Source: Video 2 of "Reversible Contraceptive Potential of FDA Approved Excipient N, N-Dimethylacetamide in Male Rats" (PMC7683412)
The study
The authors inject male Sprague Dawley rats with N,N-dimethylacetamide (DMA), a drug solvent that is also a low-affinity bromodomain inhibitor, or with PBS as control, and examine the testis, epididymis, sperm and fertility during treatment and after it is stopped.

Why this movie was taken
It accompanies the sperm count and motility measurements. According to the text, Video 1 is from the PBS group and Video 2 from the group whose DMA treatment was stopped: one intraperitoneal injection per week for 8 weeks, then 8 weeks without injections. Spermatozoa from the cauda of the left epididymis were allowed to swim out into HTF medium for 10 min at 37 °C and examined with a computer-assisted sperm analyser (Hamilton). Single greyscale panel, bright objects on a dark background; no marker is described. The file has 57 frames, 640 by 480 pixels. No clock, frame interval or scale bar is given. The small round bright spots and blurred rings are not identified by the paper.

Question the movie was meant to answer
How many spermatozoa are present, what fraction of them move, and how do they move, in a male whose DMA injections were stopped 8 weeks earlier?

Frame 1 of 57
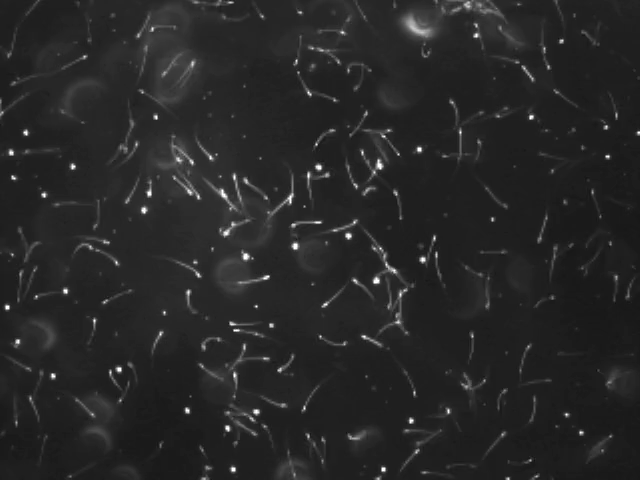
These are mature spermatozoa from a rat's cauda epididymis, the store where sperm wait after finishing maturation. Each has a head and a long flagellum: mitochondria wrap the midpiece, and dynein motors slide the axoneme's microtubules to make it bend. In other work, rat sperm are kept nearly still in the cauda and start swimming when diluted into medium, where bicarbonate and calcium raise cAMP and activate PKA.

DMA weakly inhibits bromodomain proteins, a family that includes BRDT, which germ cells need for meiosis and for remodelling their chromatin. Rat spermatogenesis plus epididymal transit takes roughly two months, so after 8 weeks without injections most of these cells probably passed meiosis drug-free. The movie tests whether that new output is plentiful and motile.

Sperm are abundant now, well over a hundred in the field, so the testis is supplying cells and the duct is delivering them. Most appear as slender scattering filaments with a brighter end, pointing in all directions, mainly single, with a few crossing or tangled. Many flagella are gently curved and some sharply bent, which could be a beat caught mid-stroke or a fixed bend. The round spots might be detached heads, droplets or other cells. Motility cannot be judged from one frame.

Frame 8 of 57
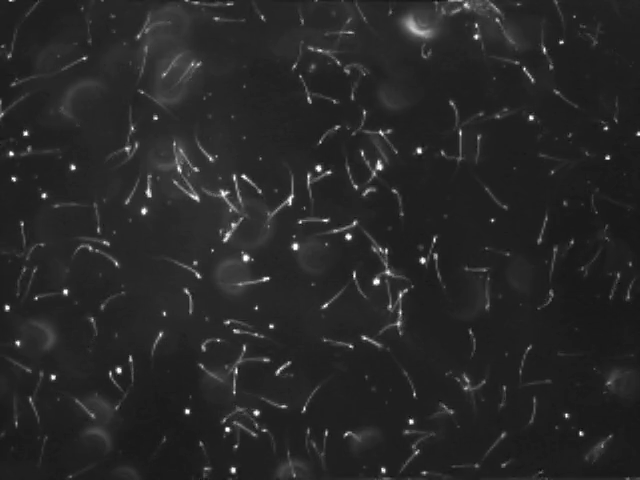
The sample is a mixture of beating and silent sperm. In the beating ones, dynein on opposite sides of the axoneme is probably switching on alternately: a cell near the centre curves one way, then the opposite way, and straightens again, while shifting only about a quarter of its visible length. Two others, below it and to its left, return to similar shapes after about five frames, suggesting a regular beat, although sparse sampling could hide faster strokes. ATP and dynein must be working in these cells, and a small forward step is about what a single beat can buy.

Many neighbours keep the same place and outline, as do the round spots. The tangled groups are mixed: some filaments in them hold still, while others bend within the first few frames. A tightly hooked cell stays hooked, so its bend looks fixed, whereas the other curves that reverse are strokes. The still sperm might be dead, not yet activated or stuck to the chamber. Nothing here attributes them to earlier DMA, since control samples also contain immotile sperm in other work.

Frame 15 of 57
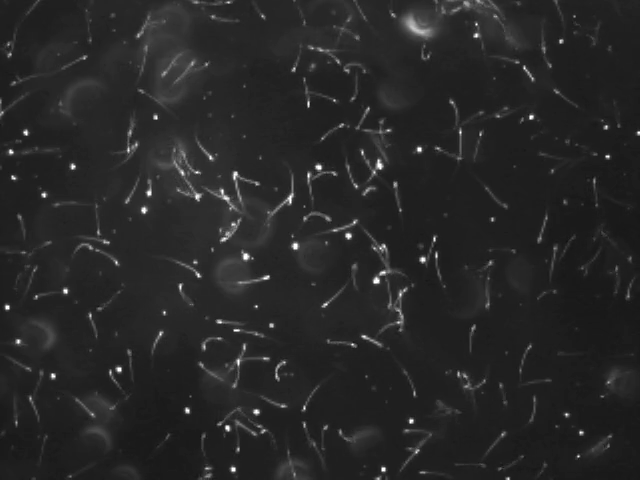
The motile sperm keep up a repeated beat and gain a little ground with each one. The central cell bends toward one side, passes through a nearly straight shape and then arches the opposite way in about seven frames, ending about a quarter of its visible length away. The cell below and to its left again returns to its starting shape after five frames, as does the curved cell further below, so cells differ in period and phase and seem to beat independently, although aliasing remains possible.

Another sperm sweeps its flagellum back and forth beside a motionless neighbour. It is not held there: its bright end has moved ahead by about a fifth of its visible length, so the two cells probably just overlap in view.

The still cells near the beating ones hold their outlines, including the hooked one, so fluid stirred by their neighbours is not visibly shifting them; they may be adhering to the chamber. Beating and forward swimming therefore need to be scored separately.

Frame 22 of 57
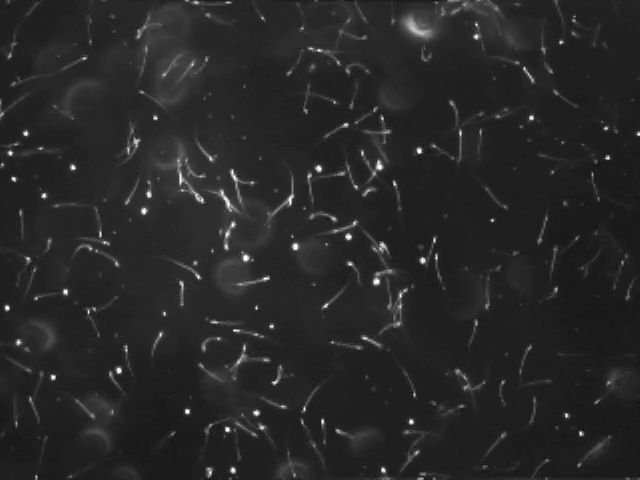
Several motile sperm now share nearly the same rhythm. The curved cell low in the tangled group, the short one to the central cell's left, and another beside a still neighbour to its right each repeat their shape after about five frames. The central cell takes about seven. Shared temperature and medium, setting dynein's cycling rate, could explain the agreement; so could sampling.

Each beat becomes a modest step forward. The curved cell reverses its bend and returns to the same shape about a sixth of its visible length farther on, while a straighter cell just above the tangle edges perhaps a quarter of its visible length over the interval, bright end first. The sweeping sperm keeps sliding past its motionless neighbour by about a seventh of its length per beat, which argues for chance overlap and against attachment.

The still sperm remain in place. The axonemes of the beating cells clearly work, and all the cells followed here are swimming, so the sharp divide is between sperm that swim and sperm that do not move at all. That divide cannot be assigned to past DMA from this clip.

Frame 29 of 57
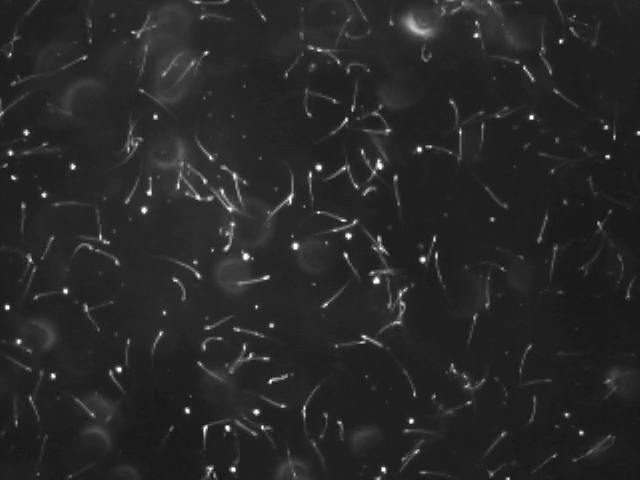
The motile sperm are completing another beat cycle, and comparing each cell at the same phase separates stroke from travel. The cell to the central cell's left, the curved one low in the tangled group and the sweeping one each regain their shape after about five frames, a seventh to a sixth of their visible length farther on. The central cell arches, cups the opposite way, straightens and arches again in about seven, ending perhaps a fifth of its length farther on, bright end first. A back-and-forth bend that still yields a regular advance suggests that the wave travels along the flagellum, since at this scale a stroke that merely retraced itself would give no thrust.

Motion continues inside the clumps too. In the low group one sperm swings its flagellum while it works its way between two crossed still sperm, bright end leading. Filaments bunched up and to the left of the central cell separate and change curvature. Crowded sperm can therefore keep working axonemes, and overlap may hide some motile cells. Isolated, unbending sperm remain unexplained.

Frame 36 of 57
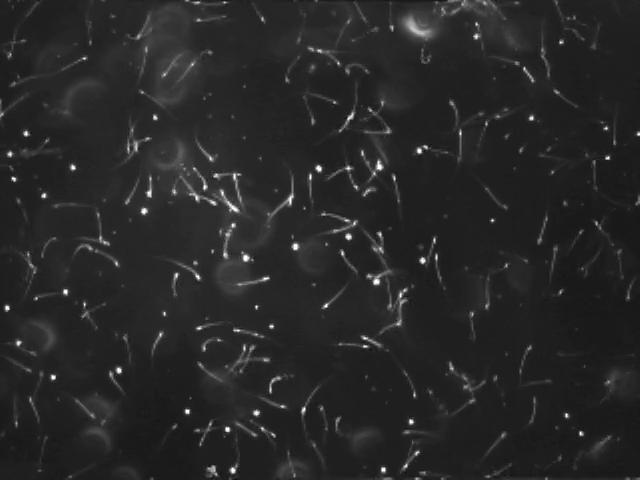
The beating sperm keep their rhythm with no visible loss of amplitude, so their axonemes still have enough ATP to repeat the cycle. The short cell to the central cell's left again regains its curvature after five frames, a little farther along. In the bunched group above it, a sperm arches, flattens, shortens in view and returns to the same sequence while it swims across the tip of an upright, still sperm. Its bright end leads and its trailing part slides along to the tip, so the contact is a crossing and the cell is not pivoting on an attachment.

The central cell takes about seven frames to go from arched through cupped and straight back to arched. It advances perhaps a tenth to a fifth of its length, until its bright end appears to meet a long still sperm, so crowding may add to the drag on its progress.

The hooked cell and many other extended sperm still hold their shapes through several of their neighbours' beats. A slow beat is therefore less likely for them than inactivity, but death and lack of activation remain indistinguishable.

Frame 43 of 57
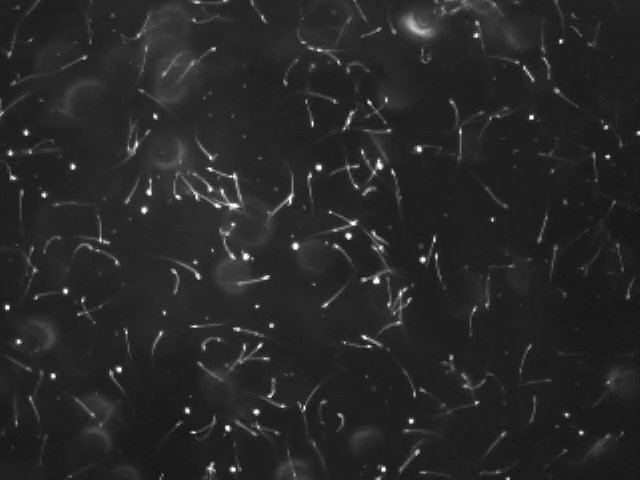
The motile sperm are all turning dynein's work into travel, at similar rates. The curved cell low in the tangled group hooks, straightens, curves the opposite way, flattens and regains its hook in about five frames, having moved about a sixth of its visible length. A short cell near the centre, beside the crossed pair, also bends both ways in about five frames and advances bright end first by perhaps a fifth of its visible length per beat.

At this scale viscosity dominates, so a stroke that merely retraces itself gives no net thrust; a bend must travel along the flagellum. Steady advance in both cells suggests that their bends do propagate, probably with small differences in waveform or drag. Toward the right margin, swimming sperm carry their bright ends forward by up to about a quarter of their length in seven frames, so the pace is much the same across the field.

The tightly hooked cell and many extended sperm remain unchanged. Their failure to beat beside active neighbours points to differences between individual cells or their attachment, rather than medium that blocks motility altogether.

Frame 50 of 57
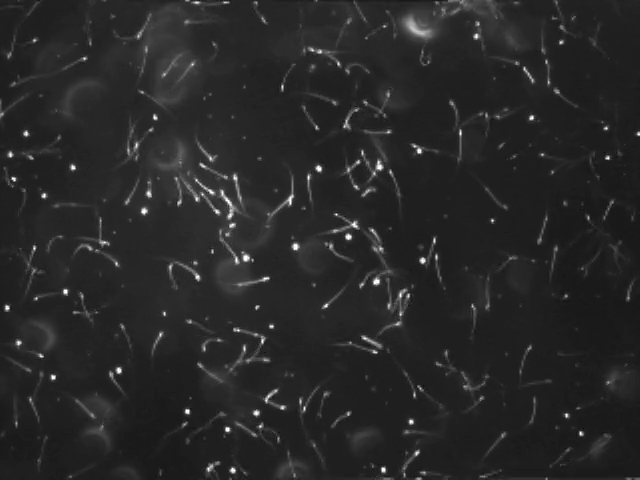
The motile sperm are running stable beat cycles, in which bending probably feeds back to switch dynein between the two sides of the axoneme. The curved cell low in the tangled group repeats its successive shapes after about five frames, each time a little farther along. The short cell near the centre also swings from cupped through straight to arched and back, bright end leading, and has now left its still neighbour behind.

The outstretched sperm above the hooked, still cell runs a quicker cycle: it arches, dims and straightens again in about four frames, its bright end advancing about an eighth of its length each time. The dimming may mean that its flagellum leaves the focal plane, so part of the stroke could be out of plane and hidden from a flat view.

In the bunched group, flagella that lay together separate and bend, showing that crowded cells remain active. Many extended sperm, and the hooked one below the outstretched cell, hold their outlines. Output therefore remains abundant, with a swimming subset among many still cells, and nothing here ties the still ones to past DMA.

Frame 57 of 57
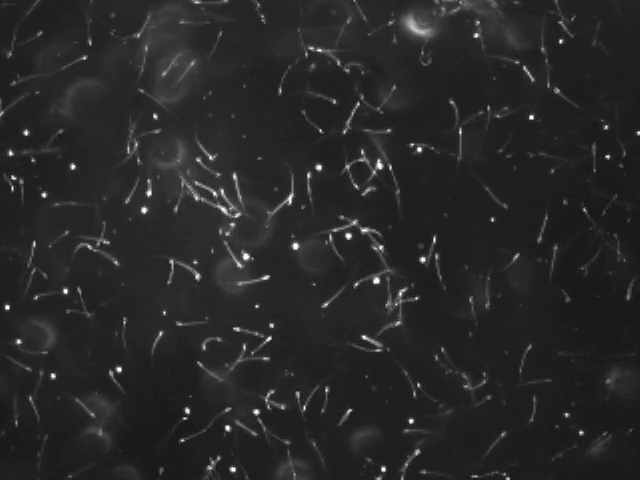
The motile sperm end the movie with beat cycles as regular as at the start. The short cell to the central cell's left has shown the same succession of shapes every five frames all along, and the curved cell low in the tangled group still regains its hook in a little over five, so neither appears to be running out of ATP or losing dynein control.

The outstretched sperm above the hooked cell shows thrust clearly. Compared at matching phases about four frames apart, its bright end leads and gains about an eighth of its visible length per beat. The central cell has now carried its bright end past the long still sperm, so meeting it did not stop it. The hooked cell and many straight ones never visibly bend. They could be dead, unactivated or stuck.

Alternate frames are offset by about one line, as in interlaced video, which suggests about 60 frames per second; periods of four to seven frames would then be roughly 8 to 14 beats per second, but the frame interval is not given. This male therefore has plentiful sperm with a working, swimming fraction. Its exact size, and any lasting DMA effect, require counts across fields and controls.

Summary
Rat cauda sperm swim by cycling dynein along the axoneme, so that bends alternate and push against viscous fluid. This male's sample contains well over a hundred sperm, both active and inactive, throughout. Active cells mostly repeat their bends every four to seven frames, with no visible slowing from frame 1 to frame 57; the real period is unknown because no frame interval is given, although line-offset alternate frames suggest about 60 per second.

Small gains per beat, about an eighth to a fifth of a visible length, add up: between frames 1 and 57, the central cell and the outstretched sperm above the hooked cell each travel about one and a half to two visible lengths, and most other active cells one or more. The spots and still sperm keep their places, so these cells are propelling themselves rather than drifting. The central cell continues past the long still sperm it met near frame 36, and others swim across or between still sperm in the clumps. No sperm followed closely beats while held in one place. Many straight and hooked sperm never visibly bend.

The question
The movie answers the question partly. Sperm are plentiful (frame 1), but a field count without chamber depth or dilution is not a concentration. About two fifths move, judged by the share of visible filament that shifts; crossings, clumps and defocus make this uncertain. Motile cells bend both ways regularly and nearly all of them progress, as frames 1, 15, 29, 43 and 57 show together. Thus, 8 weeks after the last injection, this male had abundant sperm, with a working, progressive subset.

The PBS clip gives no sign that this sample is worse: it too has well over a hundred sperm, a smaller moving share (a little under a quarter by the same measure), and swimmers advancing at a similar rate per frame. That timing fits other work in mice, where the bromodomain inhibitor JQ1 cuts sperm number and motility reversibly, with parameters normal again within 1 to 3 months (PMC3420011). One field per group cannot show recovery: that needs samples taken during treatment and more males. Nor can it separate dead sperm from unactivated or stuck ones, or test fertility.

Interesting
First, the swimmers here beat about twice as often as the PBS swimmers, four to seven frames against roughly nine or more, yet cover similar ground per frame, so each PBS beat carries its cell farther. Differences in temperature, time since dilution or activation could do this, as could the males themselves or an unequal frame interval. The difference between clips is fairly certain if both were sampled alike; its cause is not. Timed recordings from several males at a controlled temperature would test it.

Second, still and swimming cells lie side by side, with few intermediates. Swimmers pass over and through still clumps, so the medium supports motility and contact does not readily trap them. The still cells may be dead, unactivated or stuck. Viability dye, a membrane-permeant cAMP analogue and an anti-adhesive coating would separate these.

Third, several hooked sperm, including the one below the outstretched cell, keep their bends throughout. In other work, mouse sperm with poor volume regulation have angulated or coiled flagella (PMC6066314), but handling damage or a rigid axoneme could also do this. I am sure of the persistence and unsure of the cause. Changing osmolality or removing the membrane with detergent should straighten swelling-driven bends; viability dye and added ATP would then distinguish dead cells from those with defective axonemes.

